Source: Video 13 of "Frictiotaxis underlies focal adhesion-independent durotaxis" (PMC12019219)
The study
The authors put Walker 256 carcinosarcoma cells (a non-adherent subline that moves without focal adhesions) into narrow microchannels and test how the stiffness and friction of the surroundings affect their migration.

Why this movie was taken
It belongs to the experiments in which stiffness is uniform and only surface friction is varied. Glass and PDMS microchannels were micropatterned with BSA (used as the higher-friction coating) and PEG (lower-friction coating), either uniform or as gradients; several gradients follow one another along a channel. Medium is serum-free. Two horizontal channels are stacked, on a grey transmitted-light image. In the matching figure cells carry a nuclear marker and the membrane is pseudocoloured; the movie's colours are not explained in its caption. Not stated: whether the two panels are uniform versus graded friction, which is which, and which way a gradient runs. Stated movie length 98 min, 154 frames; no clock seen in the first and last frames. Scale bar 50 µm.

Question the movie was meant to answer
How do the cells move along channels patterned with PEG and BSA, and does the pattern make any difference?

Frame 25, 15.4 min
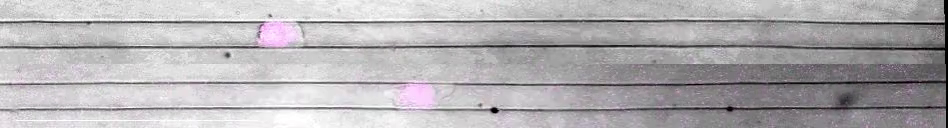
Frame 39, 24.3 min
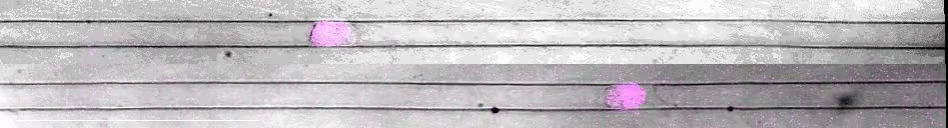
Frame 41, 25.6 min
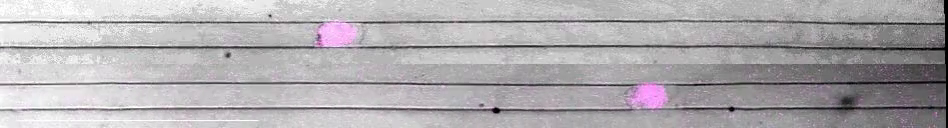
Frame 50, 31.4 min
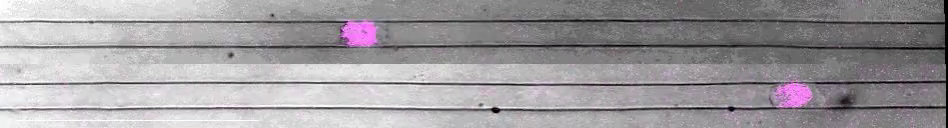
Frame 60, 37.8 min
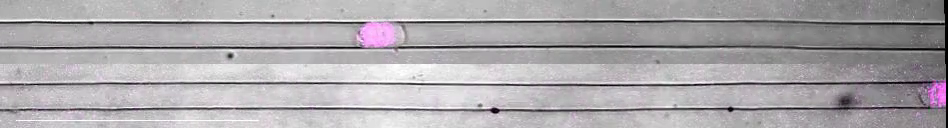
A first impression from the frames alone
The stretch where the cell braked outward is where it ran fastest on the way back. Seen: outward, the upper cell falls from about 5 µm/min to below 1 µm/min (10.9-24.3 min) over roughly 20 µm, about two body lengths. On its return it crosses that stretch at about 5-5.6 µm/min (83.3-86.5 min), with no dip. The slow creep beyond it (24-44 min) is likewise recrossed at 4-5 µm/min. Established: a motor that depends only on local friction should have similar speed at one place whichever way it points. Inference: speed depends on direction or history. Either the friction difference between front and rear biases the cell, or its contractility changed between passages. The smooth decline within about two body lengths is the sort of spatial signature a patterned gradient could leave, but a cell running down in time would look similar.

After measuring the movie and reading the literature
A turning cell retraced its slow stretch quickly
One cell in an evenly coated narrow channel slowed almost to a stop, turned, and ran back several times faster over the same ground, so a friction pattern is unlikely to be the cause; most other turning cells checked ran equally fast both ways.

What could not be tested comes first. Neither actomyosin nor the coating is imaged in this movie, so the cause of the slowing is inferred, from one cell.

The observation is real. The upper cell ran out at up to 26 px/min, fell to about 3 px/min, crept, stalled at 69 min and turned. It came back at 22-27 px/min through the places where it had braked and crept. The braking stretch took 12.7 min out and 4.4 min back, and the start of the creep 17.9 and 2.2 min. Drift, noise and repeated frames cannot account for this. The return is uniformly fast, not specially fast at the braking site, and only regains the cell's first speed. The micrometre values are uncertain two-fold because the movie's scale bar disagrees with Fig. 7h and with a 10 um channel.

The suggested signature of a patterned gradient is very unlikely. Fig. 7h-i labels this channel uniform PEG and plots this track, and the uniform mask was designed flat. The graded channel is the lower one, whose single cell kept a steady 24 px/min and never returned. The reader's general inference, that this cell's speed depended on history rather than place, stands.

The likeliest account is that the cell's polarity weakened and was then rebuilt in the other direction. One other cell, in Video 8, followed the same course, returning 3.3 times faster. The paper shows that cell's speed following its actomyosin gradient, with the peak crossing before the turn. My own intensity measure did not reproduce the outward part of that.

A count speaks against making this general. With one passage-time measure, only 1 of 17 turns in four other movies returned more than twice as fast. Video 3 gave 1.27 and Video 6 gave 0.8; 14 turns of four cells in Video 2 had a median of 1.04 and none above 2. Turning cells usually run at similar speed both ways, so reversal alone does not explain the creep, and I lower the explanation to about 70%. These comparison cells were not on PEG.

A trail left by the cell, as in adherent MDCK cells (PMC8257581), is weakened by the fast first run and by Video 2. Channel flow is untested. Slow-turn-run cycles are known in adherent cells on lanes (PMC7153896).

Verdict: real, already plotted in Fig. 7i, one case with a close partner in Fig. 5h-k, low interest. A useful check is myosin imaged in many cells passing out and back on measured uniform PEG, in fresh and in previously travelled channels.

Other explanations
1. Friction gradient acting by direction (about 5%). Against: channel labelled uniform PEG; even coating picture; flat mask; the one cell in the graded channel did not brake (n=1, no return leg). For: the coating is not in the movie, and a local defect is not excluded; the near absence of such large differences in 17 other turns leaves room for something local.
2. The first pass eases the return (trail) (about 8%). For: adherent MDCK cells run faster on conditioned substrate and turn at the edge of visited ground (PMC8257581). Against: this cell's first outward peak already equals its return speed; in Video 2, turns gave no general faster return (median 1.04), though those channels are agarose and may already have been visited.
3. Passive push by flow or pressure (about 6%). For: smooth return plateau. Against: gradual acceleration with shape change. No free particle reports flow; untested.
4. Unspecified contractility or health change in time, without loss of polarity (about 10%). For: the creep is the unusual part. Not separable here.
5. Tracking or timing artefact (about 1%). Against: checks.

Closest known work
Nearest: PMC12019219 (opened; source paper). Same cell in Fig. 7i and the same kind of behaviour with actomyosin in Fig. 5h-k. What is left as new: only the numbers, out/back ratios at one place, and that a large ratio is uncommon (1 of 17 other turns).
PMC7153896 (opened by keyword): MDA-MB-231 cells on fibronectin lanes slow near lane ends, depolarise and repolarise; same cycle, but adhesive cells at a fixed end.
PMC8257581 (opened by keyword): MDCK cells turn at the edge of their footprint and run at roughly constant speed inside it; adhesive and trail-driven.
Other hits seen as title and opening only; none described this in non-adherent confined cells.

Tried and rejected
Place-dependent speed in the return: none over x 40-400. Drift or repeated frames: too small or absent. Faster return as a rule: rejected, 1 of 17 other turns above 2-fold. The same passage-time measure does find the effect where it can be seen (Video 13 3.5, Video 8 3.3), so its absence in Video 2 counts, with the limit that Video 2 cells are on agarose, in crowded channels, and two of six tracks failed. One Video 2 turn went the other way (0.33), near other cells. Video 8 intensity asymmetry against velocity gave r=-0.88 but from heatmap colours, and near zero outward, so not relied on. Aspect ratio against speed (Spearman 0.54): frames of one cell are not independent, p value not used.

